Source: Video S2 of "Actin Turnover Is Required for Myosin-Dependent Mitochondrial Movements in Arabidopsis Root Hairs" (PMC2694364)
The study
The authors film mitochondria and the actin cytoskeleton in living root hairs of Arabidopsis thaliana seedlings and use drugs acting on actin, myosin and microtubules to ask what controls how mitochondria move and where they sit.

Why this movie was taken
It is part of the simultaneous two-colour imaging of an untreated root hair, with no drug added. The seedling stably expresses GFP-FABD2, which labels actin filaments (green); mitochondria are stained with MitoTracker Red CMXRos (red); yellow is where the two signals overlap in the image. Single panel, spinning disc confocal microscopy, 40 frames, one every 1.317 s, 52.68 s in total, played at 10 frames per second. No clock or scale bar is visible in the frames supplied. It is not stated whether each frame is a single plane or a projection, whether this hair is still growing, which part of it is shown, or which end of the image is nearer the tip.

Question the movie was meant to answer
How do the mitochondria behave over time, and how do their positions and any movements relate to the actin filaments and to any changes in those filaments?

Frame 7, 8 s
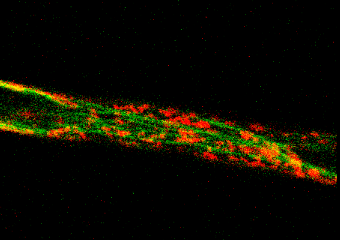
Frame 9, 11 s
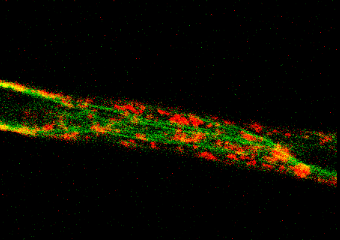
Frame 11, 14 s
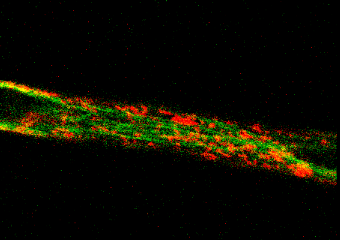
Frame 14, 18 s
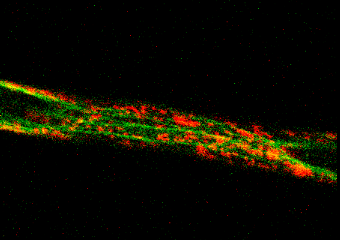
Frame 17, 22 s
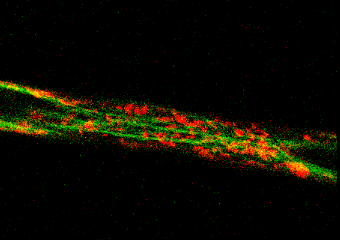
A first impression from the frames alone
Actin junction may act like a railway switch: traffic direction on the curved segment changes with the track that feeds it. Seen: from 8 to 11 s, while strands crossing from near the opposite margin feed the curved bundle, the upstream mitochondrial mass moves toward the flank. By 26-28 s the near-flank lengthwise track runs straight into the curved bundle. From then to 31 s the upstream mass and part of the flank mass move the other way, the usual direction of that near-flank lane. At 47-51 s the other track bends back toward the curved bundle, and mitochondria pack along the adjoining strand toward the flank. The two mid-cell lanes keep their directions, but the shared segment appears to reverse. Inference: rerouting brings bundles of different polarity into the segment, so direction is set by the connected track rather than by the place. The notes treat rerouting and lane direction separately and do not connect them. There is only one clear switch and a partial return, and identities are uncertain.

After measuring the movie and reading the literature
Mitochondria turn back as actin tracks begin shifting
In one plant root hair, one clump of mitochondria reversed direction at a fork between actin cables just as the cables beneath it began to rearrange, about 10 seconds before the new straight track had formed, and a single event cannot show whether the actin caused the turn.

What cannot be said comes first. This is one reversal in one hair. Neither other movie contains a fork, no cable was cut, and depth is unknown. Whether actin caused the turn is untested.

The reader proposed that the cable joined to a shared curved bundle decides which way mitochondria travel on it. The actin change is real. An oblique bridge feeds the bundle in frames 5-13; the cables then form an X, and from about frame 19 the near-flank cable runs straight in. It is gradual: beneath the mitochondrial mass, the balance begins moving to the lower strand at frame 9-10, reaches equality near frame 15 and doubles by frame 24.

The mass also reverses, but at 11.5 s, frame 9.75 (bootstrap 9.25-10.25), not at 26-28 s. So the turn coincides with the start of the actin shift and comes about nine frames before the direct feeder overtakes the bridge. This corrects my first version, which compared two windows that missed an intermediate strand.

The strict switch fails on other counts. In frames 1-8, while the mass runs right, a second cluster runs left along the flank part of the bundle and they converge. In frames 1-4 the local actin balance is already about even while the mass moves right, though the green channel is poor there. In frames 37-40 it returns to even without a clear reversal, and the main flank arrival comes from the far edge.

Over the whole movie the inner lane runs right and the near-flank lane left (p=0.005 each against shuffled frames). Short blocks are less certain: the near-flank lane at the fork is not significant before the turn. The mass does not shift sideways at the turn, so transfer between fixed lanes is not shown; the cables may change beneath it instead. Collision with the incoming cluster fits the timing too. I put the changing-cable account at about 0.45.

At frame 19, the retreat speeds up from -2 to -6 px/s (bootstrap 18.25-20.25) and part of the flank cluster leaves. This matches a new straight track but is a single coincidence.

The paper, citing this movie, already says that opposite movements use distinct filaments, that direction is constant along a filament, and that reattachment occasionally shifts direction. Turnaround on root-hair actin and polarity-set turning at crossings are also in print. Only the order of events at this one fork is added.

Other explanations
(1) Strict railway switch (the connected feeder alone sets one direction on the segment). For: the turn coincides with the start of the actin shift, and leftward traffic is strong in frames 19-31 (p=0.005). Against: the turn comes about 9 frames before the direct feeder is complete; opposite streams share the bundle in frames 1-8; no return when the ratio falls. About 0.1. (2) Collision: an incoming cluster reaches the flank site at frame 8 and the mass turns at 9-10; timing fits, one event. About 0.15. (3) Permanent cables at different depths, overlapping only in projection, with exchange of mitochondria mistaken for a turn. Not excluded. About 0.2. (4) Sweeping by moving bundles or cytoplasmic flow: bundles shift sideways in frames 10-25; neighbouring lanes run oppositely, so no uniform flow. About 0.1. (5) Drift or spliced frames: excluded. The green level drops at frames 4-5, so earlier actin measures are weak.

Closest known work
Nearest: PMC2694364 (opened), the source. Same movie and same idea, direction tied to the filament and occasionally shifting on reattachment. Left as new: only the order of events at one fork, with the turn at the start of the actin shift. PMC3953408 (opened): Arabidopsis root hair mitochondria turn around along circular actin bundles, and it recounts opposite actin polarities in different strands; differs, continuous loops rather than a changing fork. PMC5461480 (opened): in vitro myosin Va cargo at actin intersections goes straight 62% and turns 33%, turning direction set by filament polarity; not plants, no rerouting. PMC13680970 (opened): boosted mitochondria speed other organelles in Nicotiana, suggested to act via actin bundling; no junctions in the passages read. PMC13012880, PMC2504477: search openings only.

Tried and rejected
My first reading, that the turn clearly precedes rerouting by about 12 s, was too strong: its two windows missed an intermediate strand, and a window under the mass shows the shift starting at the turn. Side-to-side transfer between lanes was tested and not seen. Automatic fork position failed. Ridge traces in frames 1-4 and 40 jump between branches and are not used. Lag correlations are low in the fast lanes, so only sign is used. The centroid is flat after frame 20. Identity of the mass across frames 10-11 rests on continuity.

